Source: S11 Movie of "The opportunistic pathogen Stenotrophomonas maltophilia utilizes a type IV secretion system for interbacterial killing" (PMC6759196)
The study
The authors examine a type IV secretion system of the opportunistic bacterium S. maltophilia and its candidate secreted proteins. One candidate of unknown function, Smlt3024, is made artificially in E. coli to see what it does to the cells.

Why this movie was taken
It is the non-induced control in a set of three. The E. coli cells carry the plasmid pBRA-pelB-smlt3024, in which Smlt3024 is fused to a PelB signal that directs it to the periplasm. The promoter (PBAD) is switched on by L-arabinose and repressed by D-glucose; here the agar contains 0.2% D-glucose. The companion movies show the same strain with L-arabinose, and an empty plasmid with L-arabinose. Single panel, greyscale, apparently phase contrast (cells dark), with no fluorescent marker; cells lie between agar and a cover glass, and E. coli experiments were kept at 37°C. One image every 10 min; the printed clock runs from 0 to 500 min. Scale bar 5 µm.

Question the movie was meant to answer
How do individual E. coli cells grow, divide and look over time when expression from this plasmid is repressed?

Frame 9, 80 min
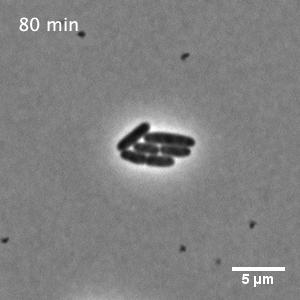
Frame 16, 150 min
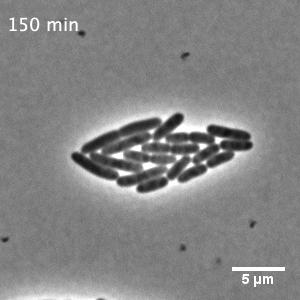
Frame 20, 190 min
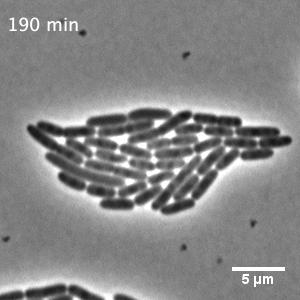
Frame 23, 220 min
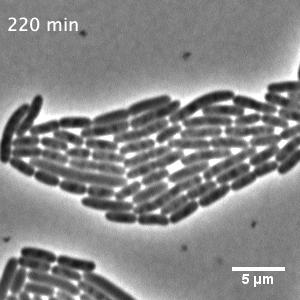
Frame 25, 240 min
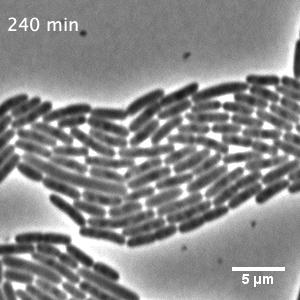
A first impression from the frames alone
Slow growth deepens over two generations and ends in abrupt loss of phase density. Seen: the smaller product of an off-centre division elongates with a doubling time near 60 min against about 40 min for the colony. It divides late, and both daughters stay near 3-4 µm for more than 100 min while touching growing neighbours. One then pales within 10 min around 290 min while its sister stays dense. Inference: both daughters inherited a cell-intrinsic defect, and it progressed from slow growth to arrest to probable envelope failure. Leaky Smlt3024, plasmid or resistance loss if a selecting antibiotic was present, or inherited damage are all possible. The repressed state matters because rare leaky expression would be a real background for the induced movie.

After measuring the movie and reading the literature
Two sister bacteria stall, then one probably lyses
In a thriving E. coli colony one cell divided late into two daughters that both stopped growing for over two hours, and one then abruptly lost its contents; a related but not identical event in the single empty-plasmid movie suggests the cloned protein is not required.

What cannot be tested comes first: there is no viability dye, z-stack, plasmid or DNA marker, and only one movie per condition. Cause and membrane failure are therefore inferred.

The movie is the 'nothing happens' control, E. coli with a repressed toxin gene growing into a sheet. One of the four cells present at 60 min founds a line that fails. It is not slow at first: its doubling time to 90 min is 36 min, identical to its sister. Later it fits 63 min, but a noisy three-frame niece gives 57 min, so the mother's slowing is weakly shown until it nearly stops at 140 min. It has become two cells by about 150 min, at over 7 µm in total.

The firm result is what follows. Both daughters stop growing: the right one stays at 3.3-4.1 µm to 320 min, the left one at 2.8-4.0 µm to 280 min, with neither dividing. A touching neighbour doubles in 41 min and another edge cell lengthens from 2.7 to 4.0 µm in 20 min and divides. Position at the edge is not enough to explain the arrest.

At 290 min the left daughter becomes as pale as agar (grey 70 to 127; agar 131), while neighbours and sister change by 7 units or less. The remnant deforms over the next frames. Lysis is the best reading; the sheet also starts to buckle nearby, so displacement keeps about 12%.

The empty-plasmid movie shows a related event in one of six early cells. A mother reaches 9.7 µm and divides late; one daughter halts at 6.2-6.7 µm and vanishes between 240 and 250 min, leaving a smear at the free edge. It is not identical: that mother was no slower than her sister at first (46 against 55 min), and the other daughter kept growing for about an hour before stopping. It was also in arabinose. So it makes a need for Smlt3024 unlikely without excluding a part for it here. Induced cells look different: short, slow and persistent.

Inherited damage, loss of plasmid resistance and chance imaging damage all remain. The paper does not state whether the pad held antibiotic, and published resistance-gene loss acts more slowly.

The paper says both controls 'grew normally'; Fig 4G shows both colonies without marking these cells. Lineage-wide arrest after gene or plasmid loss is known. What is left is an unreported, ordinary instance, useful as a reminder that arrest and probable lysis occur in the control background.

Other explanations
1) Leaky Smlt3024 in this lineage: about 8%. Against: glucose; related event with empty plasmid; induced cells are short, slow, dividing and reported viable. Not excluded, because the S10 event is not identical and is n = 1.
2) Plasmid or resistance loss with spectinomycin on the pad: about 30%. For: lag, then both daughters affected; possible with both plasmids. Against: the paper does not say the pad held antibiotic ('when appropriate'); pBRA is pBAD24-derived, a multicopy type rarely lost (background knowledge); published resistance-gene loss slows growth only after 5-7 generations.
3) Inherited or DNA damage: about 35%. For: late division at 7 and 9.7 µm. Against: division completed; elongation not shown to be linear in S10; no marker.
4) Local nutrient limit or compression: under 5%; touching and edge cells grew.
5) Identity swap: about 5%, L at 240-280 min being weakest.
6) Out-of-plane movement instead of lysis: about 12%.
7) Imaging damage or other chance failure: not separable; within the remaining 35% or so.

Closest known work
Nearest opened: PMC9090333 (passages), E. coli losing a chloramphenicol-resistance gene under drug decline over 5-7 generations and 163 of 260 stop. Same: slowing and arrest within a lineage. Differs: engineered deletion, slower onset, known cause.
PMC10899753 (passages): plasmid loss in microcolonies; ccd plasmid-free segregants filament and 22 of 41 fail to resume division; control-plasmid segregants do not filament. Differs: toxin-antitoxin cause, not known in pBRA.
Abstracts only: PMC8123628 (lysis by SulA), PMC11666246 (genome-limited growth), PMC8858994 (failed regrowth after stationary phase).
Left as new: only an unreported instance, the joint arrest of two sisters with probable lysis of one in this repressed control. Ten or fewer keyword searches cannot show that spontaneous cases are absent from print.

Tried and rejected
Slow growth from birth: rejected, 36 min equals the sister. Leaky Smlt3024 as a required cause: made less likely by S10, not excluded. Global brightness change at 290 min: rejected. Repeated frames: none. A fixed-axis grey trace of the S10 cell drifted off the cell (162 to 77 with no trend) and was discarded; cell-following axes replaced it. A claim of linear elongation in both mothers was dropped because the S10 increments rise. A claim of unusually high frequency was dropped: two lineages only. Arrest in S12: uninformative, all cells there are slow. A long filament in S11 was noted, not analysed. R after 320 min: leaves the field, not tested. First scripts failed on an import.

